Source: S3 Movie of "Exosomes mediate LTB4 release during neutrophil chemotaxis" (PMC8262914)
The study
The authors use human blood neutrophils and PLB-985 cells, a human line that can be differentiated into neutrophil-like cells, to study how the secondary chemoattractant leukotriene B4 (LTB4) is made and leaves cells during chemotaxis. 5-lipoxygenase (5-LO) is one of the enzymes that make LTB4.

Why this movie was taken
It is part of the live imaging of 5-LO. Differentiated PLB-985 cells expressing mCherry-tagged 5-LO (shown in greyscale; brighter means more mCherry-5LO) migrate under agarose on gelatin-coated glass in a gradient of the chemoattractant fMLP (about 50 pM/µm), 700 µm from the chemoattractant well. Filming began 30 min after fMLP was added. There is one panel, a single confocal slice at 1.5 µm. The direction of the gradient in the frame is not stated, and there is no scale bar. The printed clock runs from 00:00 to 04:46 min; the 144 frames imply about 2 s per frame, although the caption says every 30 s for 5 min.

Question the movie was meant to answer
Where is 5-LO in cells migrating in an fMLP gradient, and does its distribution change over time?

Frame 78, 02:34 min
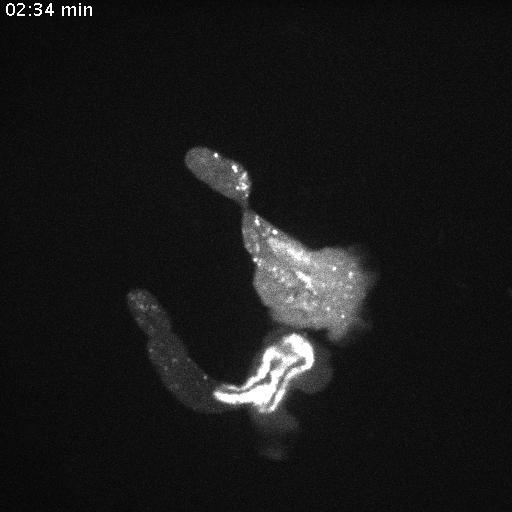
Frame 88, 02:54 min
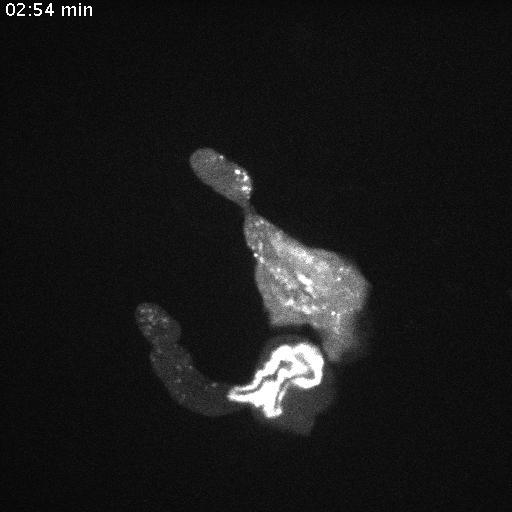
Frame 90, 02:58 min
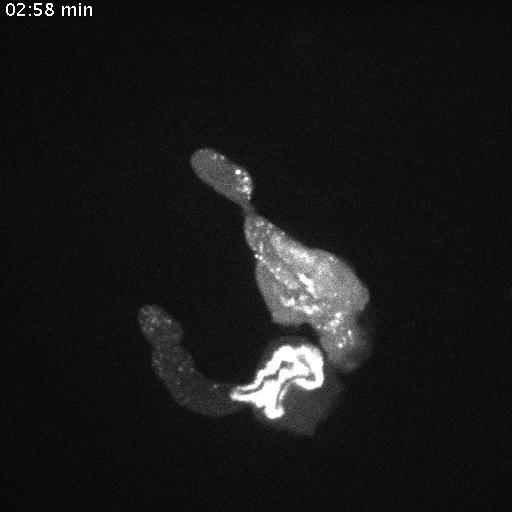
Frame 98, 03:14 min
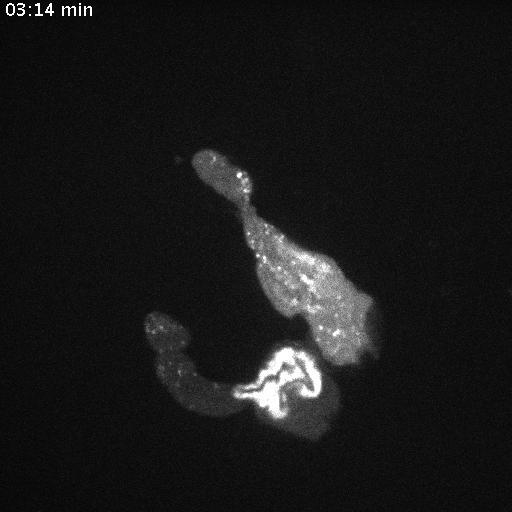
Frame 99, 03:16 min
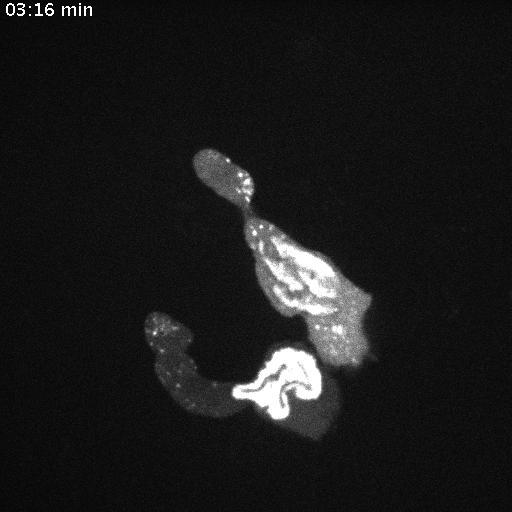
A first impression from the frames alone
Beaded rows of 5-LO along the nuclear lobes. Seen: when the slice grazes the upper nucleus (02:34–03:14 and 03:40–03:58), short bright patches and dots form rows that match the lobes revealed at 03:16. The rear-flank row looks beaded rather than continuous. Established: activated 5-LO can join FLAP at the nuclear envelope. Inference: the beads could be envelope domains, sites where 5-LO vesicles bud, or vesicles lined up beside the envelope. Some patches are probably just grazing cuts through lobe undersides. No bead is seen leaving the nucleus.

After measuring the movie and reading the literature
Dots along a crawling cell's nucleus, identity unresolved
In one crawling white-blood-cell-like cell, bright spots of a signal-making enzyme line up along the nucleus; most are broad patches as expected from grazing its uneven underside, and a few small beads cannot be told apart as nuclear-surface spots or nearby vesicles.

The nucleus of this migrating cell is several long lobes filled with mCherry-5LO. The focal slice moves: saturated pixels around the upper nucleus collapse at frame 78, dip at 89 and 98, and return at 99. When the slice lies near the nuclear underside, bright lobes give way to rows of patches and dots.

The rows are stable structure. Thirteen spots persist in the registered frames, all 13 on the nuclear footprint, although registering on the nucleus favours this. Only 4 of 13 are true beads, as small as cytosolic vesicles and below the resolution limit; 9 are broader patches. They lie on every lobe, so the emphasis on the rear flank is not borne out. There, neighbours sit about 0.6 µm apart and a similar row is seen before and after the slice enters the nucleus.

What they are is not settled. I first took the focus jumps as decisive, because two rim beads fade at frames 89 and 98 while a neighbouring bead, V, does not. The missing control came out against that: vesicles far from the nucleus fade just as much (5 of 8 at frame 89, 8 of 12 at frame 98). The jumps therefore cannot separate nuclear bumps from vesicles.

For the broad patches, a grazing cut through an uneven, 5-LO-rich nuclear surface remains most likely. The second cell's nucleus breaks into similarly broad fixed blobs when grazed, and unstimulated nuclei in S1 are folded and mottled. For the 4 beads, vesicles, bumps and envelope domains are all open. V behaves most like a vesicle lying on or under the lobe, while B1 and B2 move and brighten with the lobe. No bead leaves the nucleus. S2 and S4 are saturated and cannot test any of this, and there is no envelope marker.

The passages and figures that I opened do not discuss beads. The same group later described envelope buds in chemotaxing neutrophils and says that they are loaded with 5-LO; 5-LO clusters on the envelope are known in activated RBL-2H3 cells; the 2022 budding paper could not be opened. Every candidate is thus of a known kind. What is left is an unmarked live view of four small beads in one cell: worth a z-stack with an envelope marker, not a finding by itself.

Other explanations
For the 4 beads: (1) 5-LO vesicles lying beside or under the nucleus, about 35%. For: vesicle size (4 of 4); same response to focus jumps as off-nucleus vesicles; V keeps its contrast when the nucleus drops out and stays near one place on the lobe to frame 120; a spot probably the same is followed to 138, linked across a 10 px jump and focus change. Against: B1 and B2 ride with the lobe and brighten with it (0.89, 0.77). (2) Envelope domains or buds, about 25%. For: fixed to the lobe, about 0.6 µm apart, related structures in print. Against: no marker, no detachment, not stimulated-versus-unstimulated. (3) Grazing bumps, about 35%, as above. (4) Chromatin texture or freely diffusing nuclear protein: cannot be excluded, about 5% on its own. Shot noise: rejected, because spots persist in registered frames.

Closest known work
Nearest opened: PMC12922757 (same group, 2026; passages): neutrophils chemotaxing under agarose have LBR-positive envelope buds with cPLA2alpha, and 5-LO on cytosolic vesicles that likely come from buds; it states that 5LO/FLAP/LTA4H load onto buds. Same: enzyme system and assay. Different: markers, Airyscan and expansion microscopy, PMNs and dHL60. Left as new here: only an unmarked live view of 4 small beads in one PLB-985 cell. PMC6368329 (opened, passages): dSTORM 5-LO and FLAP clusters on the envelope of activated RBL-2H3 cells, mean area 2-4x10^4 nm2; different cell type and resolution. PMC10211458 (Arya 2022, envelope budding at ceramide-rich domains): could not be opened, known only through citations. PMC12206380: could not be opened. PMC13160171 (search opening only): envelope-limited chromatin sheets in RA-treated HL-60/S4, another source of folded envelope. PMC4711796 (opened): primer on 5-LO on MVBs.

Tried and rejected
Against my reading: (a) off-nucleus vesicles respond to the focus jumps like nuclear spots, so the jumps at 89 and 98 do not identify the beads; my earlier 'artefact' verdict is withdrawn. (b) Rim variation is lower on the rim than on the control path (0.05-0.07 against 0.08-0.21), and the control's split-half repeatability is as high; the control path crosses a neighbouring lobe. (c) Correlations between distant groups along the rim are weak, e.g. 0.19 between 94-97 and 110-113, because the row shifts about 6 px; continuity through the bright interlude is by eye. (d) Second-nucleus blobs match in spacing (8.1 against 9.2 px) but rarely in bead size (1 of 14 against 4 of 13); some lie at the measuring-window edge. (e) Spot (285,280) on the rim does not follow depth (-0.14). (f) First FWHM fits were inflated by sloping background. (g) B1 tracking jumped onto V in 78-81. (h) Automatic tracking of V failed at 121; relinked by hand.

